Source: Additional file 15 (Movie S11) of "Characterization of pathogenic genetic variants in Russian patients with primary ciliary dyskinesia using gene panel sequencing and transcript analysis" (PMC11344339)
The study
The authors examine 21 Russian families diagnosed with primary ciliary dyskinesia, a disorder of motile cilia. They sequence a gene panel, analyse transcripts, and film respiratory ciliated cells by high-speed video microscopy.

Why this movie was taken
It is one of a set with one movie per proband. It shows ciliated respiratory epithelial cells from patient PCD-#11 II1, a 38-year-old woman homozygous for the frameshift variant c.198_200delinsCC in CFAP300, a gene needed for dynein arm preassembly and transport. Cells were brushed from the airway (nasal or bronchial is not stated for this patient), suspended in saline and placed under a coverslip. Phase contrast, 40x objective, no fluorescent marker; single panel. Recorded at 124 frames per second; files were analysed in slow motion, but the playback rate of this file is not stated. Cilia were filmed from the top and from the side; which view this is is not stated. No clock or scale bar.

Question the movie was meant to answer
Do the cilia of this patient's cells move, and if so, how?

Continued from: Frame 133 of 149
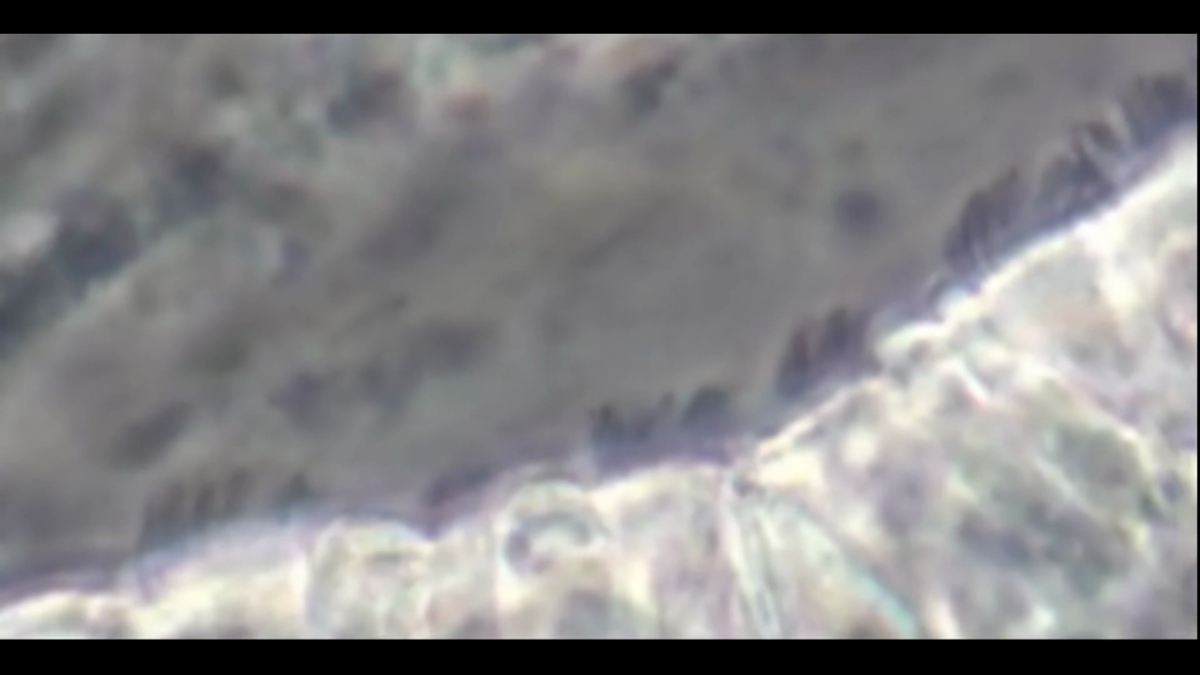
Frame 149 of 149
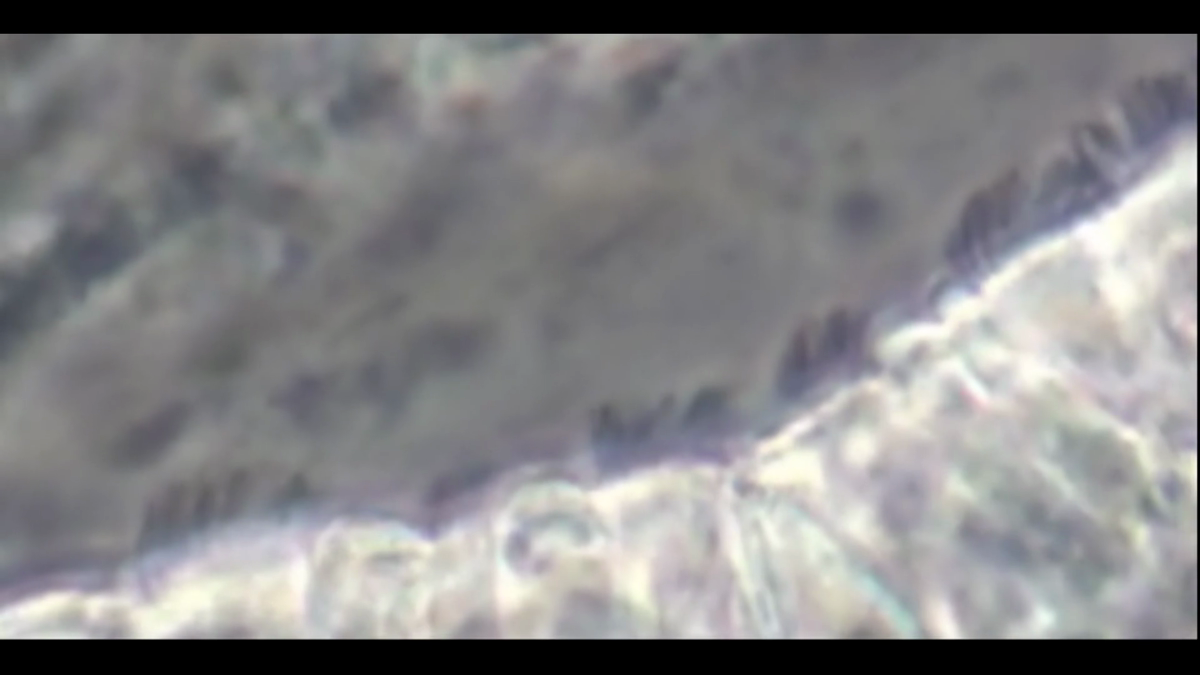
The cilia stay immotile to the end of the movie: over this last 129 ms, if file frames match camera frames, the converging shafts in the dense tufts beyond the apical bulge keep their tips and gaps, and no shaft in the shorter tufts bends or twitches. The whole record then covers about 1.2 s, roughly twelve cycles at 10 Hz, so the answer for this strip is that the cilia do not visibly beat.

Underneath, the cells have built axonemes that reach into the saline but probably cannot slide their doublets, because without CFAP300 the dynein arms are not supplied to the cilium. Several neighbouring cells share the failure, as an inherited defect would predict. The missing arms are inferred from the genotype, not seen, and injury to the whole strip is still possible. Twitches spaced more than a second apart, or cilia elsewhere in the sample, lie beyond what this movie can test.

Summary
Airway epithelial cells clear mucus by beating motile cilia, in which dynein arms use ATP to slide neighbouring doublets and the axoneme turns sliding into bending. CFAP300 helps supply those arms. Here several neighbouring columnar cells have built cilia that project into the saline, but the cilia did not visibly beat. Tufts kept their lean, tip outline and gaps from frame 1 to frame 149, about 1.2 s if file frames match camera frames, with one very small exception. One 10 Hz cycle had passed by frame 14 (105 ms), one 2 Hz cycle by frame 62 (490 ms) and one 1 Hz cycle by frame 133 (1.07 s), without a stroke. The whole view sways by 2 to 3% of a cilium's length at roughly 8 to 10 Hz, but cell bodies and distant material sway equally, so this is probably vibration and not a beat. The exception is a short tuft near the ring-containing cell, which shifted by 1 to 2% of a cilium's length between frames 85 and 114 and did not return. The out-of-focus material in the saline creeps slowly the same way through the movie; the kymograph's steady bands hide this because the line runs across the drift. The likeliest cause of the stillness is missing dynein arms, inferred from the genotype and from other patients with the same variant, who lacked both arm types [PMC12347484]. Sampling injury or ATP loss remains possible.

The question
No: the resolved cilia do not beat, so there is no beat pattern to describe. For this strip over about 1.2 s, the movie answers clearly. Once the shared sway is removed, the other resolved tufts stay within about 1% of a cilium's length of their resting place in every frame, whereas cilia of another patient in the same set sweep widely at about 7 Hz. For the patient as a whole, the answer is partial: this is one strip, some tufts are blurred, and smaller movements or rare twitches could be missed. That matters because one other homozygote kept a stiff, unsynchronised beat [PMC9561811]. No frame is an exact repeat, but the true frame interval is not confirmed. The movie does not show why the cilia are still.

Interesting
First, some shafts in the dense tufts beyond the apical bulge converge at their tips. They could be stuck by mucus, or their basal bodies could be poorly aligned: a patient with this same variant had disorganised basal feet, probably secondary to lost motility [PMC9561811]. Convergence is fairly clear, its cause is not. Washing, mucin staining and electron microscopy of basal feet would separate these.

Second, one short tuft leaned slightly toward the bulge over roughly 100 ms and stayed there. The shift is measurable but tiny; passive drag by fluid or mucus, blurred material drifting across it, or a feeble twitch could explain it. A longer recording with tracer beads, before and after washing, would tell passive drag from a twitch.

Third, a rounded cell contains a ring-like inclusion. It could be a vacuole, a secretory store or an engulfed cell, and might indicate stress. The inclusion is visible, but its identity is a guess. Viability, membrane and mucin dyes would help, and a viability dye combined with filming would also test whether still cilia belong to living cells.

